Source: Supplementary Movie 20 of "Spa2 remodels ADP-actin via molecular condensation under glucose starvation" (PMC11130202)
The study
The authors ask whether and how Spa2, a scaffold protein of the yeast polarisome, acts on actin in different nucleotide states, using living yeast and purified proteins.

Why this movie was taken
It tests whether the number of linked copies of one Spa2 region (amino acids 281-535) matters for what it does to actin. No cells are present. Purified rabbit muscle actin monomers carrying ADP (3 µM; 10% labelled with Oregon Green 488, 0.5% with biotin for attachment to the coverslip) are filmed by TIRF microscopy, which shows fluorescence close to the glass. Bright signal is labelled actin, shown in grey; Spa2 is not seen. Three panels, left to right: ADP-actin alone; with Spa2(281-535); with Spa2(281-535) fused to a trimerization coiled-coil motif ("tri"). The printed clock runs from 00:00 to 09:50 (read as min:s), 60 frames, about 10 s apart. The delay between mixing and 00:00, the Spa2 concentration and the scale bar length are not given in the text available for this movie.

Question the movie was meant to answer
Does either form of Spa2(281-535) change how ADP-actin assembles over about 10 min, and do the two forms differ?

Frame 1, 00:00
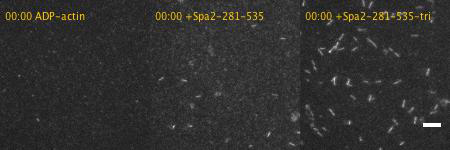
Actin monomers assemble into polar filaments once a small nucleus forms, and nucleation is the hard step because actin dimers and trimers fall apart quickly. ADP-actin makes it harder still: in other work its critical concentration is roughly 2 µM, well above that of ATP-actin, so 3 µM gives only a weak drive to polymerise and slow elongation. In yeast, Spa2 scaffolds the polarisome, where formins build actin cables. Here no formin is listed, so the test is whether Spa2(281-535) itself helps ADP-actin assemble, and whether linking three copies, which could hold several monomers or short oligomers together, strengthens that.

The three mixtures already differ at 00:00. ADP-actin alone has formed almost nothing resolvable, only a few faint specks. With Spa2(281-535), about a dozen short filaments lie at the glass. With the trimerized form, several dozen short, separate rods are present, somewhat longer and mostly of similar length, a few touching or crossing. Both Spa2 fields, but not the control, also hold a few hazy patches that may be small aggregates. This suggests more nucleation with Spa2, and more again with linked copies. However, better capture or stabilisation of filaments at the surface, or different delays after mixing, could also contribute; growth and new appearances over time will help separate these.

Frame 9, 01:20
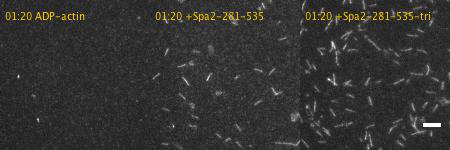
Both Spa2 mixtures gain actin filaments over these 80 s, mainly in number rather than length. With Spa2(281-535), the dozen or so filaments roughly double and become somewhat longer; the trimer field, already populated, also fills in further and stays the densest. Actin alone still shows only a few specks, two of them brighter, so the difference is not closing.

Many newcomers appear as ready-made rods from one frame to the next. Because ADP-actin should add only a few subunits per second at this concentration, they probably formed in solution and then landed, so the count reflects both nucleation and capture. One Spa2(281-535) filament instead lengthens by joining: a short rod at 00:50 is met by a second at 01:00, and by 01:10 the two form one straight filament about twice as long, which holds to 01:20. That fits end-to-end annealing or a tight overlap. Several other rods in this field swing between frames, as expected if sparse biotin holds them at one point, and some filaments in both fields meet in V shapes; whether Spa2 links them or they merely landed together is unclear. Slow lengthening alongside rising numbers favours help with nucleation or stabilisation over faster elongation.

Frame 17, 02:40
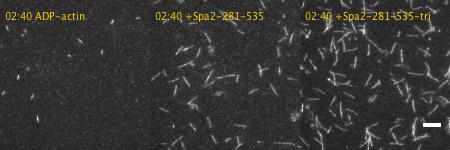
ADP-actin is now slowly assembling on its own too: the control has gone from a few specks to around a dozen, and two of the first specks have grown in place into very short filaments. So 3 µM does exceed the critical concentration here, and Spa2 is speeding up a process that actin can start unaided. Both Spa2 fields stay far ahead. The Spa2(281-535) field gains many more filaments, while the trimer field remains densest.

Growth is now visible on individual filaments held at the glass in both Spa2 fields, which lengthen by only about an eighth of the scale bar per minute, a pace close to that of the growing control specks. New rods still arrive already formed, so nucleation in solution plus capture probably accounts for most of the rise in number.

In the Spa2(281-535) field, two of the hazy patches now hold filaments: by 02:00 two short rods splay from one, and a filament approaching another stays attached by its end from 02:30. Spa2-actin assemblies could bind or seed filaments there, though a sticky spot would too. In the trimer field, one filament joins another nearly end to end and then separates, while a neighbouring junction, reached as one filament lengthens, persists. Such mixed stability does not yet establish that Spa2 crosslinks them.

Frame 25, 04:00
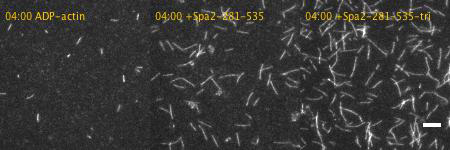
Actin filaments in both Spa2 mixtures are now joining up as well as multiplying. In the trimer field two neighbouring short filaments become one long, bent filament within about 30 s, faster than the slow growth of their tips would close the gap, and it stays continuous to 04:00, so end-to-end annealing or a tight overlap is likely. In the Spa2(281-535) field two rods whose ends lie close at 03:20 form one smooth arch at 03:30 that also holds, so such joining does not need the trimer. Annealing of bare actin is known from other work (PMC9252579), and need not involve Spa2 at all.

Elsewhere in the trimer field, a chain of filaments meeting at their ends holds for about 50 s, and several rods converge on an anchored filament and form a patch brighter than any single one, as side-by-side overlap would. These longer-lived contacts are consistent with linking by trimeric Spa2, though crowding and shared anchoring still compete.

ADP-actin alone rises from about a dozen to nearly twenty filaments, the earlier ones slightly longer, and some shift or leave. Its count stays far behind, which supports Spa2 raising filament formation or stability, although better capture remains possible.

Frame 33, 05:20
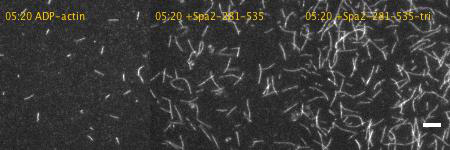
Actin filaments in the trimer field are now forming small networks whose connections vary in lifetime. By 04:30 a continuous strand joins the bright patch of overlapping rods to a neighbouring arched filament. It holds for at least 20 s, then by 05:10 opens into two separate strands, so this join was probably a reversible overlap rather than annealing. Close by, a three-way junction survives the whole 80 s, extra rods gather at the far end of one of its arms, and by 05:20 short filaments next to them have closed a small triangle. That mix would fit several weak bonds per contact, as linked Spa2 copies could provide, but the surface tethers could also hold a junction in place.

The Spa2(281-535) field continues to gain filaments, some longer or curved, and rods cluster there too. ADP-actin alone rises to roughly twenty-five short filaments. Two of its pieces, separate but touching on and off at 04:00 to 04:20, form a single bent filament from 04:30 that then stays continuous, so end joining and bending do not require Spa2; at 05:20 another rod touches its tip. What still separates the mixtures most clearly is filament number.

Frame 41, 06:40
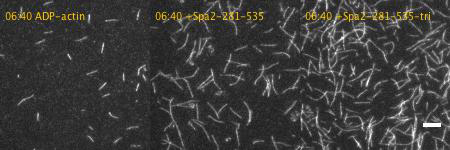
Filament number now rises only slowly in both Spa2 mixtures, and most of the change is filaments pivoting and exchanging partners. With the trimer, one short rod swings up to meet a corner of the small triangle at 05:30 and has swung away by 05:50, so that contact was brief. The triangle itself, already closed at 05:20, keeps all three sides to 06:40. The three-way junction also holds throughout, while a further filament joins one of its arms. Such unequal lifetimes fit weak, reversible bonds, perhaps Spa2-mediated, though surface tethers could also set them.

With Spa2(281-535), some filaments are longer and grouped rods persist, so clustering is not unique to the trimer.

ADP-actin alone gains only a few filaments, but those it has keep lengthening, as expected above the critical concentration: with few nuclei, the actin it assembles now goes largely into existing filaments. Its bent filament stays in one piece after the rod touching its tip swings off at 05:30, so the end join made without Spa2 is durable and only the extra contact was passing. The gap in filament number remains.

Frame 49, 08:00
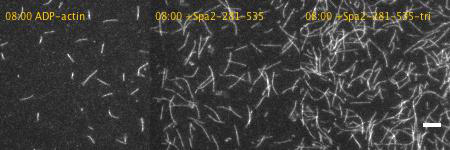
In the trimer mixture, actin filaments are now gathering into fans that share a base. Near one edge of the field, a few upright filaments at 06:40 gain blurred companions by 07:10, converge on one bright spot by 07:20, and are a sharp, splayed brush at 08:00. The blur suggests filaments moving in and out of the thin layer above the glass before settling, so a loose cluster may have landed, or free filaments joined those already held. Spa2 linking their ends or sides would explain the shared base; a sticky patch of surface could too.

Elsewhere the triangle of filaments gains a neighbour: from 07:00 a filament extends from its upper corner, and by 07:50 it closes a larger four-sided ring around the same sides. Nearby, two rods crossed as an X until 07:10 lie nearly parallel by 07:20, then separate or are replaced, so side-by-side contact remains reversible. A looped filament persists throughout.

The Spa2(281-535) filaments mostly pivot and regroup, with little change in number. ADP-actin gains only a few, including a longer one that swings about a tether, so even now its filaments remain far sparser.

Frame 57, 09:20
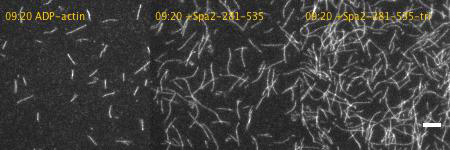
Filaments in the trimer mixture now form a mesh in which some joins hold while the filaments around them move. A four-sided ring of short filaments keeps its outline for the full 80 s; a curved filament beside it lies apart from it around 08:10 to 08:30, then by 08:40 reaches one side and stays close to 09:20, while loose rods nearby pivot, vanish or are replaced. The splayed brush also keeps its shared base, so it is not just a passing collision. Several weak Spa2 bonds per junction could explain this persistence, but tethered filaments that merely overlap could look the same.

With Spa2(281-535), one crossing point of long filaments also persists, several filaments still meet beside one of the hazy patches, and a hairpin-like pair at 08:50 has opened or separated by 09:10. Lasting contacts therefore do not need the trimer, and on their own do not show linking.

ADP-actin alone gains a few filaments, including longer ones, so it remains above its critical concentration. The order of filament density is unchanged: trimer, then Spa2(281-535), then actin alone. This fits enhanced nucleation or stabilisation, with capture still unresolved.

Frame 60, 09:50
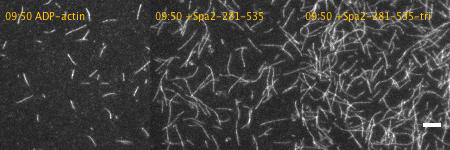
The actin mesh formed in the trimer mixture keeps its main joins to the end while its looser partners exchange. The four-sided ring holds its outline, and one side gains an overlapping rod by 09:50. Nearby, a rod that meets the end of a longer filament at a sharp bend stays joined to it from 09:20 to 09:50, while a smaller rod touches that bend at 09:30, stands apart at 09:40 and touches again at 09:50. Long-lived and passing contacts thus sit side by side.

With Spa2(281-535), two upright filaments meet in an arch at 09:40 and part by 09:50, while other contacts persist. In ADP-actin alone, a rod briefly touches a long filament's end, so passing contact needs no Spa2.

Over the movie, both forms yield far more ADP-actin filaments than actin alone, and the trimer yields most, yet filaments followed one by one lengthen at similar, slow rates in all three mixtures. Nucleation or stabilisation, strengthened by linking copies, therefore fits better than faster elongation; crosslinking is plausible, and surface capture remains unexcluded.

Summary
Actin filaments form when monomers first build an unstable nucleus. ADP-actin at 3 µM, only modestly above the roughly 2 µM critical concentration known from other work, has a weak drive to do so. Alone, it showed only specks at 00:00, about a dozen mostly short filaments by 02:40, roughly twenty-five by 05:20 and a sparse field of longer filaments at 09:50. With Spa2(281-535), a dozen or so short filaments were present at 00:00; they multiplied by 02:40 and formed a crowded field of longer, often curved filaments by 05:20 to 08:00. With the trimer, several dozen rods were already there at 00:00, and a dense mesh had formed by 08:00. Many filaments appeared ready-made, so they probably nucleated in solution and then landed. Those that could be followed growing lengthened by only about a tenth of the scale bar per minute, at similar rates in all three mixtures. Filaments also joined end to end and stayed joined in every mixture, including actin alone at 04:30, so annealing does not need Spa2. Other junctions lasted from 10 s to several minutes, which fits weak, reversible linking or simple overlap between tethered filaments.

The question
The movie answers partly. Both forms clearly yield more ADP-actin filaments than actin alone: at 02:40 the traced filament length is about nine times the control with Spa2(281-535) and about twenty times with the trimer, and the gap remains at 09:50. Because growing filaments lengthen at similar rates (few could be followed, so a small difference could be missed), the gain lies in how many filaments form, survive or are held, not in faster elongation. The trimer field is densest throughout, most strikingly at 00:00, so linking copies probably strengthens the effect. Its rods are also longer at 00:00, so they had been growing for longer: they nucleated earlier, or the delay after mixing was longer. Its lead over Spa2(281-535) narrows from about 2.4-fold to 1.4-fold, although crowding hides filaments late on. Spa2 concentrations are not given, so copy number may not be matched. Nucleation or stabilisation fits best, but better surface capture is not excluded. One field per mixture shows no reproducibility for the trimer; for Spa2(281-535), the companion Supplementary Movie 12 (10 nM) shows the same excess over actin alone, while Spa2(1-281) looks like the control.

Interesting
First, filaments in the trimer mixture share bases and hold junctions, as in the brush at 08:00 and the ring whose first three sides close at 05:20 and last to 09:50. Trimeric Spa2 may crosslink filaments. Persistent contacts also occur with Spa2(281-535), so this movie alone does not show it. In companion movies, however, ADP-actin with the trimer gathers into thick bundles within an hour (Supplementary Movie 21), whereas with 5 µM Spa2(281-535) it stays an unbundled mesh (Supplementary Movie 16), so linked copies probably do add crosslinking. Confidence is moderate, because concentrations may differ. Low-speed sedimentation, or two-colour TIRF with labelled Spa2 and filaments matched in density, would test it.

Second, the trimer's advantage is largest at the start. Linked copies may mainly speed early nucleation, with monomer depletion slowing later gains, or mixing delays may differ. Confidence is low. Pyrene assays with known start times and equal Spa2 protomer concentrations, plus the coiled coil alone, would separate these.

Third, hazy actin-containing patches lie in both Spa2 fields but not in the control. They do not spread, yet with Spa2(281-535) filaments attach to several of them from about 02:00 and still radiate from one late in the movie. They could be Spa2-actin assemblies that bind or seed filaments (Spa2 is known to phase-separate, PMC6838200), or inert sticky aggregates. Most filaments appear away from them, so they are probably not the main source. Confidence is low. Labelled Spa2, photobleaching recovery and a comparison with an unrelated protein would distinguish them.

